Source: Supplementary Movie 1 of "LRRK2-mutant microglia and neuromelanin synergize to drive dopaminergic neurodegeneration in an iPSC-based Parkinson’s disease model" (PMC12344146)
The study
The authors make microglia-like cells from human induced pluripotent stem cells of healthy donors, Parkinson's disease patients with the LRRK2 G2019S mutation, and gene-corrected isogenic lines. They test how these cells respond to stimuli including neuromelanin (NM), the pigment of dopamine neurons, and how they affect dopamine neurons.

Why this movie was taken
It is a live-imaging example of control microglia (healthy donor line SP09, no LRRK2 mutation) cultured alone for about a week and then given purified NM particles, extracted from neuronally differentiated SH-SY5Y cells expressing human tyrosinase. It is a single greyscale transmitted-light view (the methods say phase contrast, a related figure says bright field), with no fluorescent marker. 20X objective. The description gives one image every 3 min, 5 h in total, at 8 fps; the file has 82 frames, which at 3 min would be about 4 h, and the methods give 2 min intervals for 16 h, so exact timing is unsure. NM dose is given as 5 µg/ml in one place and 5 ng/ml in another. No clock or scale bar.

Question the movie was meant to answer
How do control human microglia move and behave when NM particles are present, and do they interact with the particles?

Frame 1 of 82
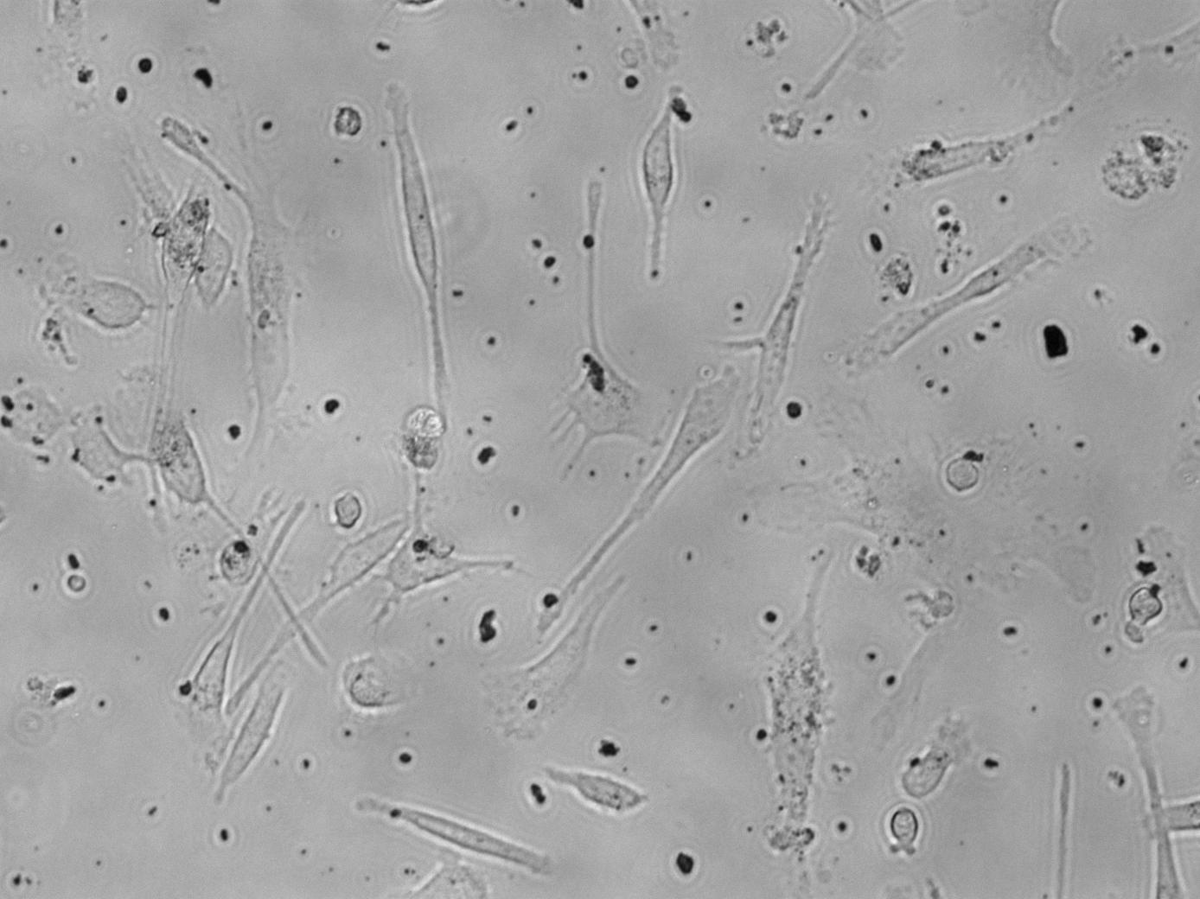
These human microglia, made from a healthy donor's stem cells, are spread out as separate, polarised cells among neuromelanin particles, and some already touch or carry pigment. Microglia are the brain's resident phagocytes. They crawl by pushing out actin-rich protrusions and pulling up the rear, and they bind particles through surface receptors, wrap membrane around them and pass them to lysosomes. Neuromelanin, released when dopamine neurons die, is hard to degrade, so the experiment asks whether control cells find it, engulf it and keep moving.

Most cells here are long spindles with one or two thin processes, and several end in a broad, thin, ruffled sheet, probably a leading edge, which suggests a migratory state; direction needs later frames. Others are flattened and granular, and a few are round, perhaps weakly attached or dying. The pigment absorbs light, so the dense dark grains between cells are most likely free neuromelanin, and plenty remains unclaimed. Some grains sit at process tips, and a cluster lies over the body of a fan-shaped cell with fine spikes, so contact began before this frame. One still image cannot separate swallowed pigment from pigment resting on the membrane; grains that travel with a cell would show capture, though not by itself internalisation.

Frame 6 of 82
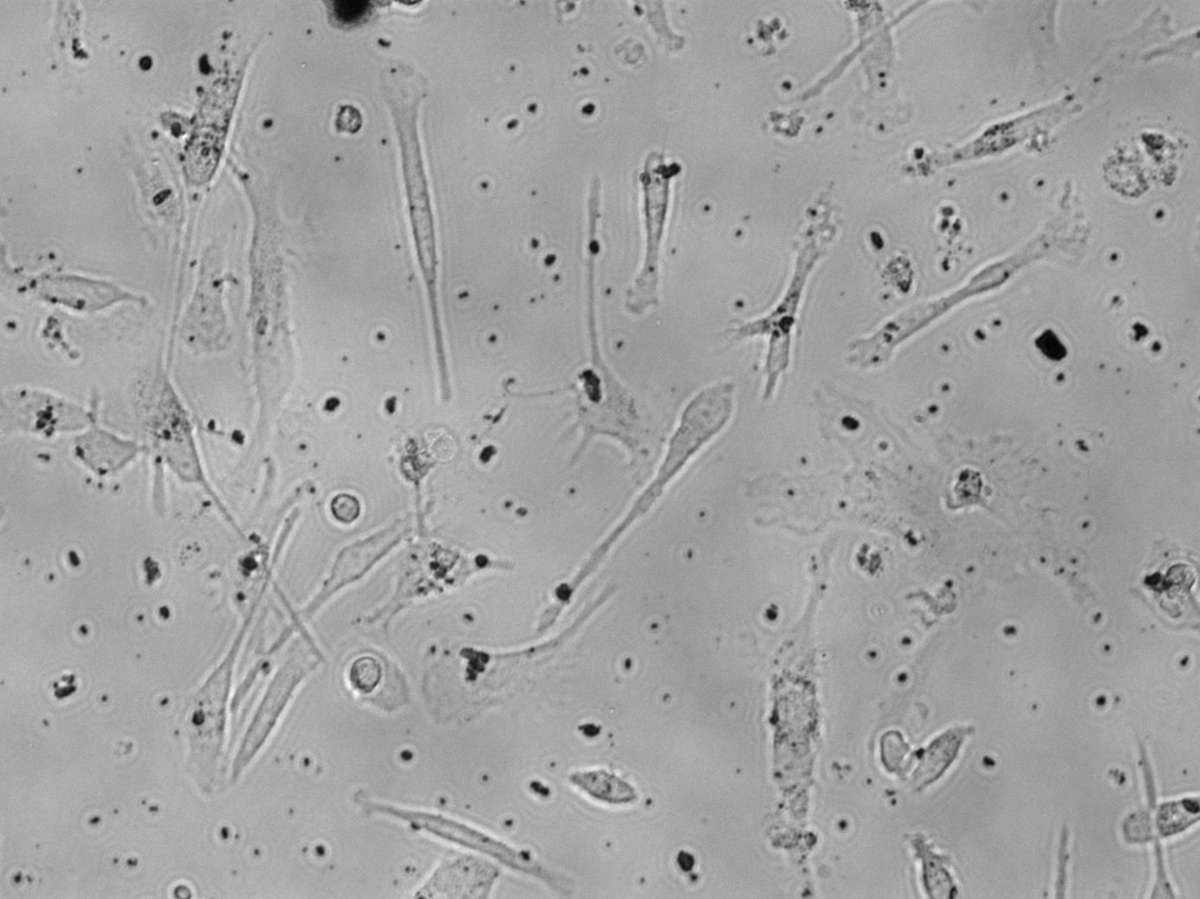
The microglia are collecting neuromelanin quickly, within about a quarter of an hour if frames are 3 min apart, and one goes through an engulfment-like sequence. A small, clear, round cell lying over the very flat cell has a dark clump at its rim at first; the clump presses onto it by frame 2, spreads within its outline by frame 4 and breaks into separate grains there by frames 5–6. Receptor binding, a phagocytic cup and internalisation would explain this, although pigment lying on top cannot be excluded.

The flattened cell below the long central spindle spreads its thin sheet toward a free clump, which shifts onto the cell and is packed into one compact mass. The small spindle farther up turns its tapered end into a broad front and crawls that way, towing pigment at its rear: firm attachment, though not proof of engulfment.

The branched spindle near the centre shortens as several grains appear on it, then starts to lengthen again, and the star-shaped cell gains a grain on its process and more over its body. Pigment is still settling, with stationary grains rising by about half, so some probably fell onto the cells.

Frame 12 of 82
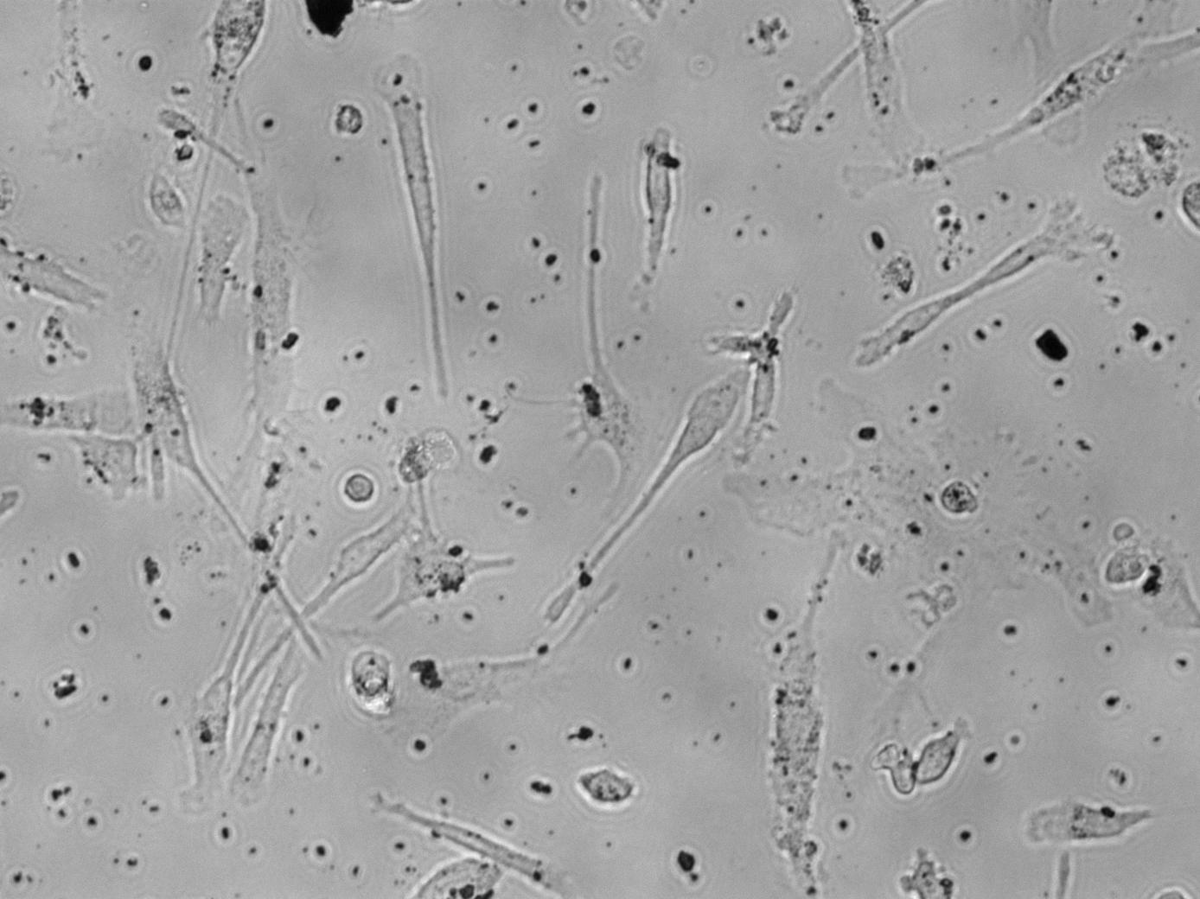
The microglia are now gathering pigment toward their bodies, while their polarity keeps changing. In the star-shaped cell, the grain on its side process moves inward although the process stays extended, and the scattered grains over its body draw into a tight cluster. The grain therefore travels along the process, probably by retrograde actin flow on the surface or motor transport in a vesicle. The flattened cell steadily carries its compact clump toward the end away from its long process, as its sheet narrows.

The branched spindle holds its upper arm out, then retracts most of it within one frame interval, as if adhesions gave way under tension; its lower process has lengthened and its grains remain at the branch point. The granular cell at upper right stretches, its body moving away while pigment stays near the opposite end. The small spindle has lost its broad front, so its crawl was not sustained. The round cell beside the flattened one loses its spread skirt and becomes compact and refractile, possibly detaching, dying or being engulfed.

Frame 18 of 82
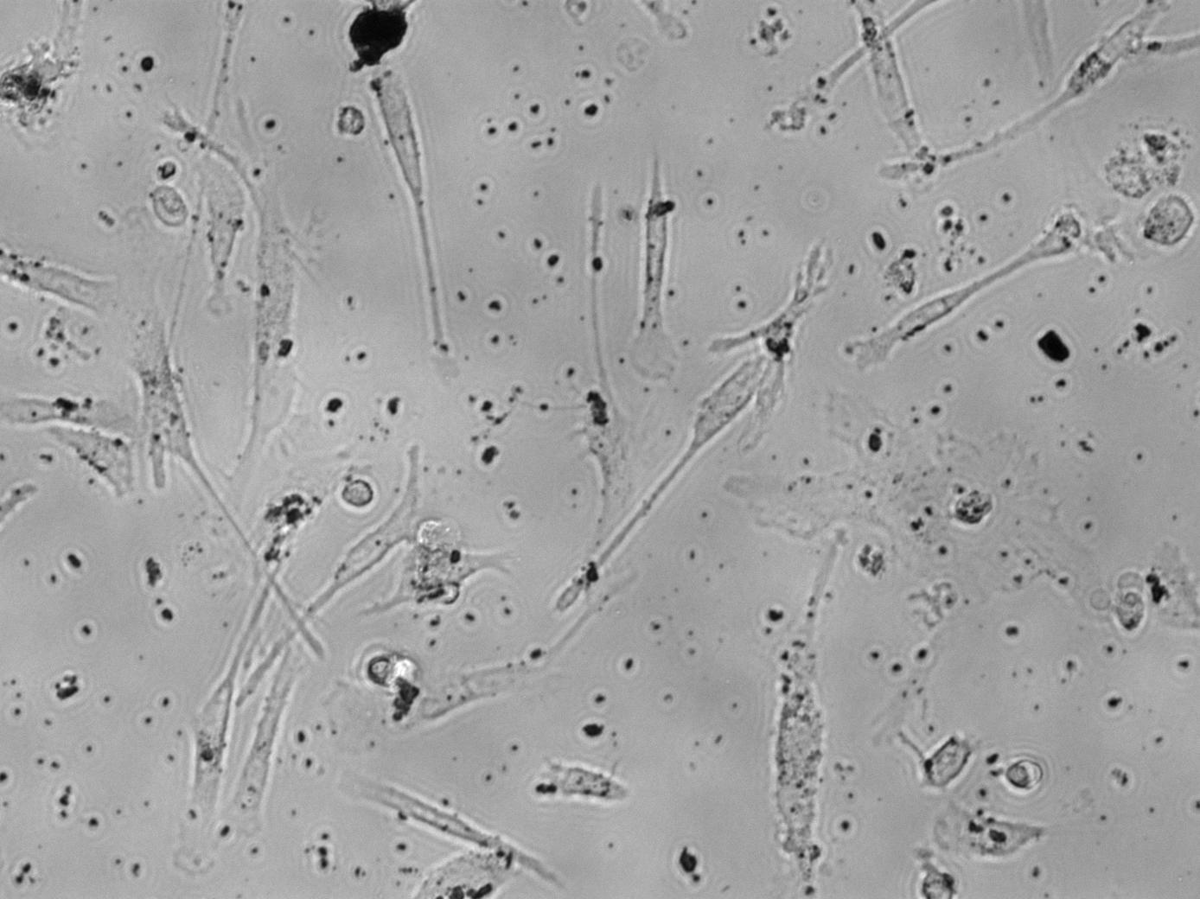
The microglia now handle whole loads as well as single grains. The star-shaped cell had a granular body on the end of its upper process; the process shortens, mostly within two frame intervals, and draws it down onto the cell, where it stays. This looks like capture by binding and actomyosin retraction, perhaps of a dying cell or its remains, though engulfment is not shown.

Cargo does not stop crawling. The pigmented cell at lower right moves more than its own width with its grains. The small spindle lengthens, re-forms a broad front and advances with pigment toward its rear, so its earlier loss of front was a pause. The small oval cell near the bottom reaches a nearby free grain only in the last interval.

The flattened cell's clump now sits against the refractile round cell, possibly pushed there or handed over. Near the crossed spindles, grains gather into one mass at a process tip. Many isolated grains remain unclaimed, so uptake depends on local contact.

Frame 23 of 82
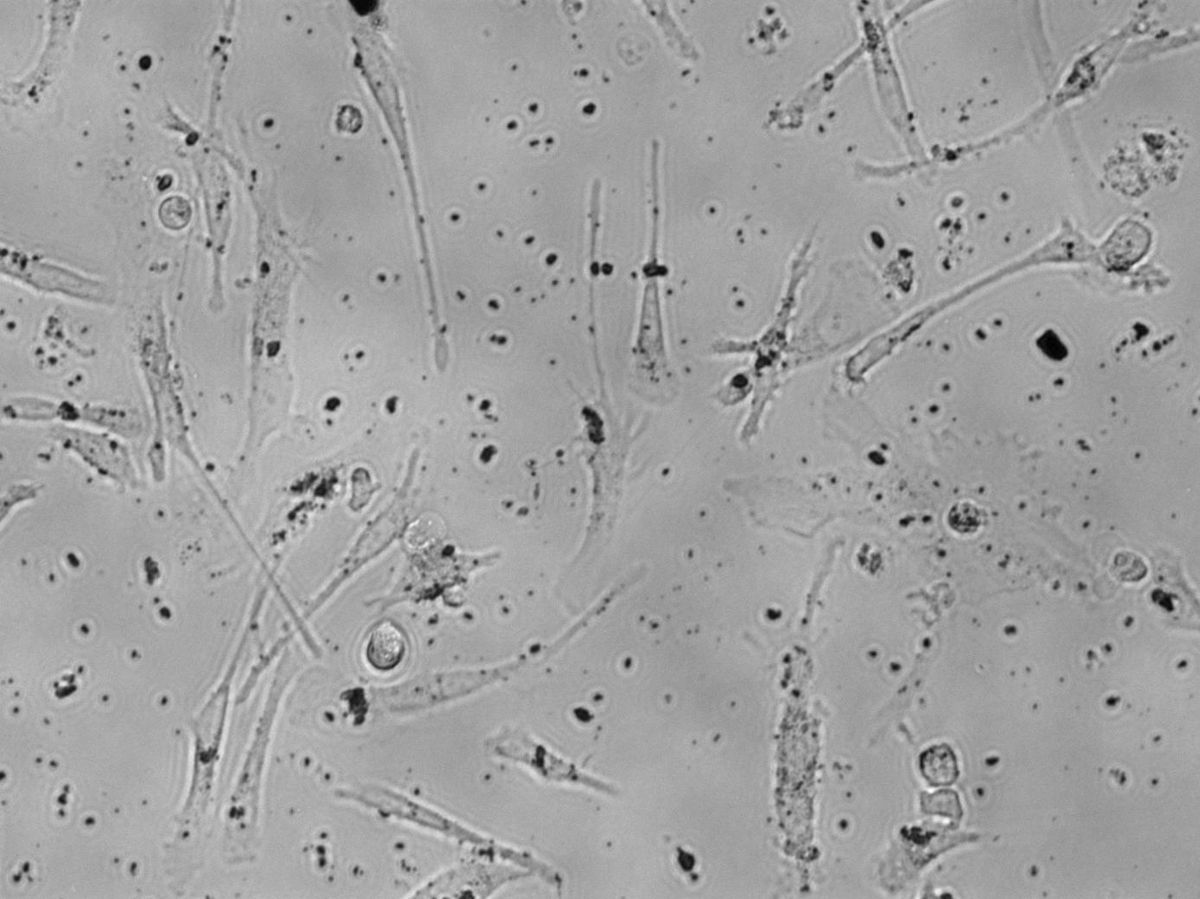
The microglia are now bringing captured pigment inward, partly by retracting whole processes. The long oblique spindle crossing the branched cell lets go at its far tip and collapses most of its long rear process within about two frame intervals; the grain near that tip rides back toward the body, while its front spreads as a thin sheet beyond the branched cell, which stays in place. This looks like adhesion failure followed by actomyosin contraction, with the cell crawling under its neighbour.

In the small spindle, the grain at the rear shifts toward the front faster than the front advances, so cargo moves relative to the cell. The small oval cell elongates, and the grain it had just reached now lies over its middle; surface transport and internalisation both fit.

The microglia also meet other cells. A round granular cell approaches the tip of the spindle at right at a steady pace, which fits its own crawling as well as pulling. At lower right, a smooth round body comes to lie on the pigmented cell from frame 20 and slides off it by frame 23, so this contact does not become engulfment.

The flattened cell's clump moves with its end and separates from the round cell, which argues against the handover I suggested.

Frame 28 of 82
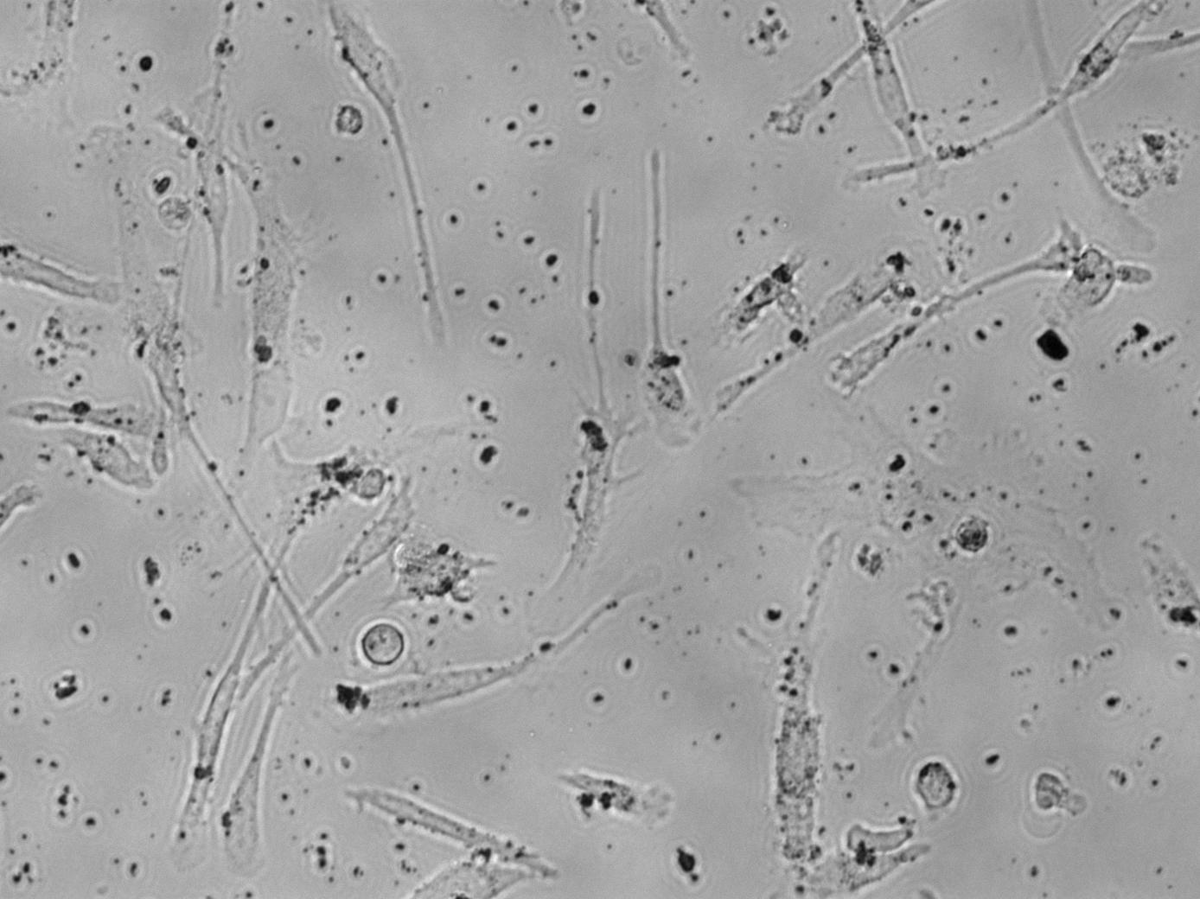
Two microglia that lay over each other separate within about one frame interval, and each leaves with pigment. Right of the paired long spindles, the branched cell pulls up and contracts around most of the grains, while its thin, flat partner keeps a large grain on its rear process. The partner then draws its broad front against a free clump and a granular body, and both move onto it, fitting receptor binding followed by actomyosin pulling.

The small spindle beside them keeps crawling away from a tail whose tip stays anchored. Its pigment moves along the tail faster than the front advances, until it sits against a shortened body. A single grain held off to one side keeps level with this pigment frame after frame, so it is probably tethered to the same cell by a process too thin to see.

The small oval cell near the bottom adds to its load. It stretches one end toward a second free clump until frame 25, then snaps short within one interval; the clump follows and is on the cell by frame 27, consistent with tethering and contraction. The round cell at the right spindle's tip pushes out a thin sheet from about frame 25, so it looks like a living, spreading microglia touching pigment rather than a target.

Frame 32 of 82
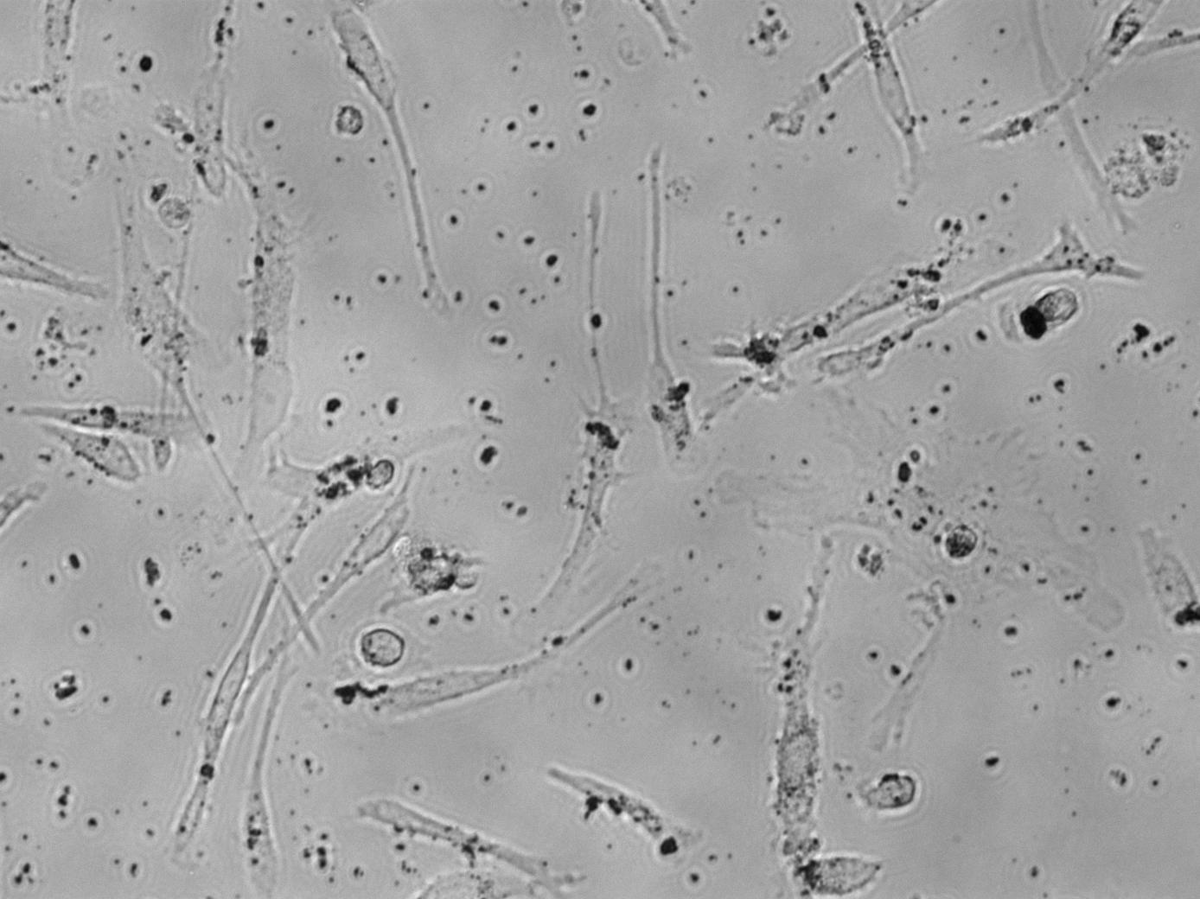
The round cell at the right spindle's tip leaves within about one interval, becomes compact and refractile, and meets the large dark particle. That particle then shifts with it as a thin skirt of membrane shows around the pair. It is therefore a motile microglia handling an unusually large load. Capture is supported; engulfment of so large a particle is not shown.

The branched cell's separation was only temporary. It draws its grains into a tight cluster, extends short spikes, and moves back onto its former partner's rear process.

The upper right spindle retracts its long process over about three intervals, faster in each one, and its grains ride toward the body. Accelerating recoil fits adhesions giving way one after another under contraction. The small oval cell near the bottom stretches out, reaches another free clump and draws it slightly inward while still carrying earlier grains, so its load has not stopped it collecting.

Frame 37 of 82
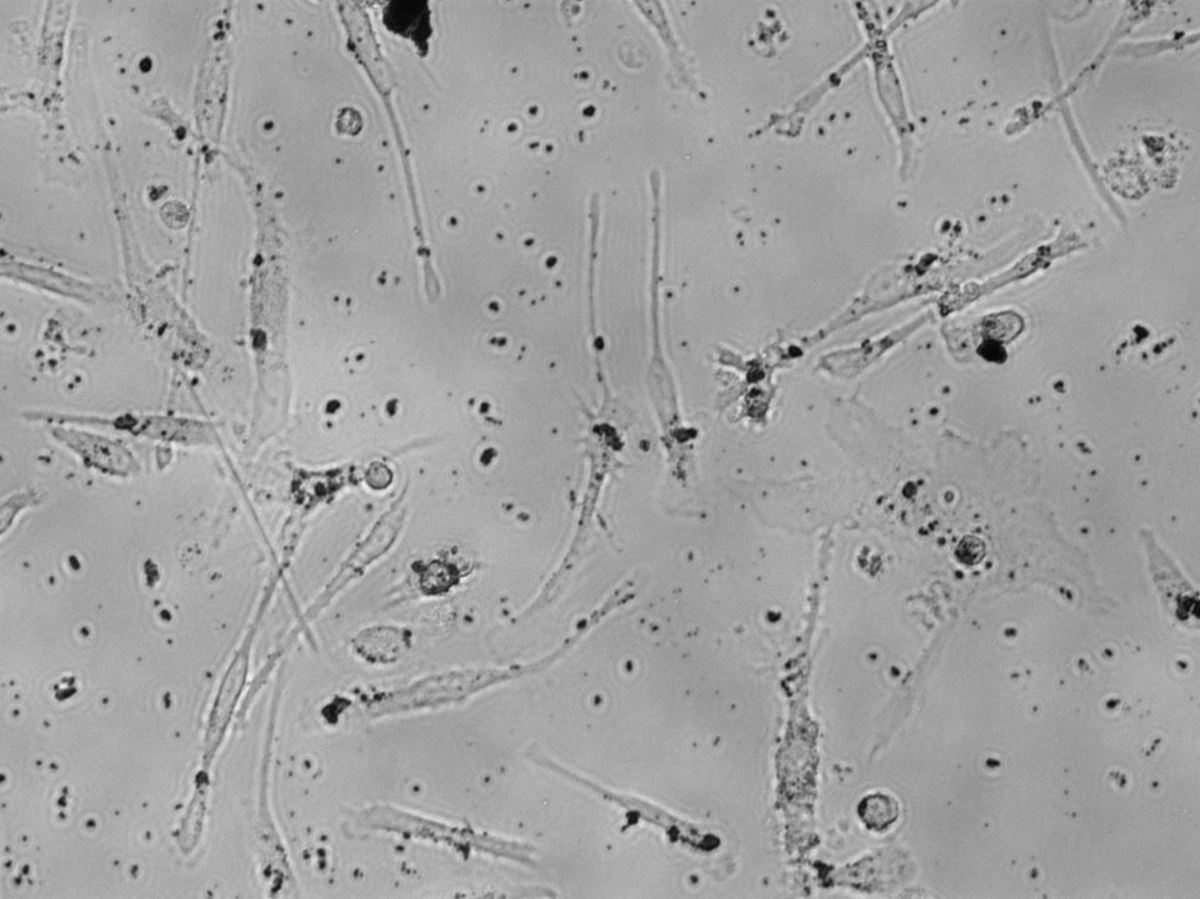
The microglia are switching between round and spread forms while keeping their pigment. The smooth round cell beside the flattened, clump-bearing cell respreads within two intervals into a flat, granular sheet, so it was alive; my earlier suggestion that it was dying or being engulfed now looks wrong. The round cell above the lower right granular cell does the reverse, pulling in its skirt by frame 34. Such quick switching probably reflects changing adhesion and cortical tension.

The motile round cell crawls steadily toward the paired spindles behind a thin lamella. Its large particle swings from its side to beneath it, so the load is held but still looks external. The lower paired spindle meanwhile retracts its fanned end and thickens.

The branched cell replaces its fine spikes with blunt lobes, then its grains split into two masses as the adjoining process disappears; their overlap hides which cell retracted it. The small oval cell stretches, its newest clump now riding near the advancing end. The large dark aggregate at the top returns to an edge where it already lay in frames 12–26, so it is probably loose or attached to something just outside the field.

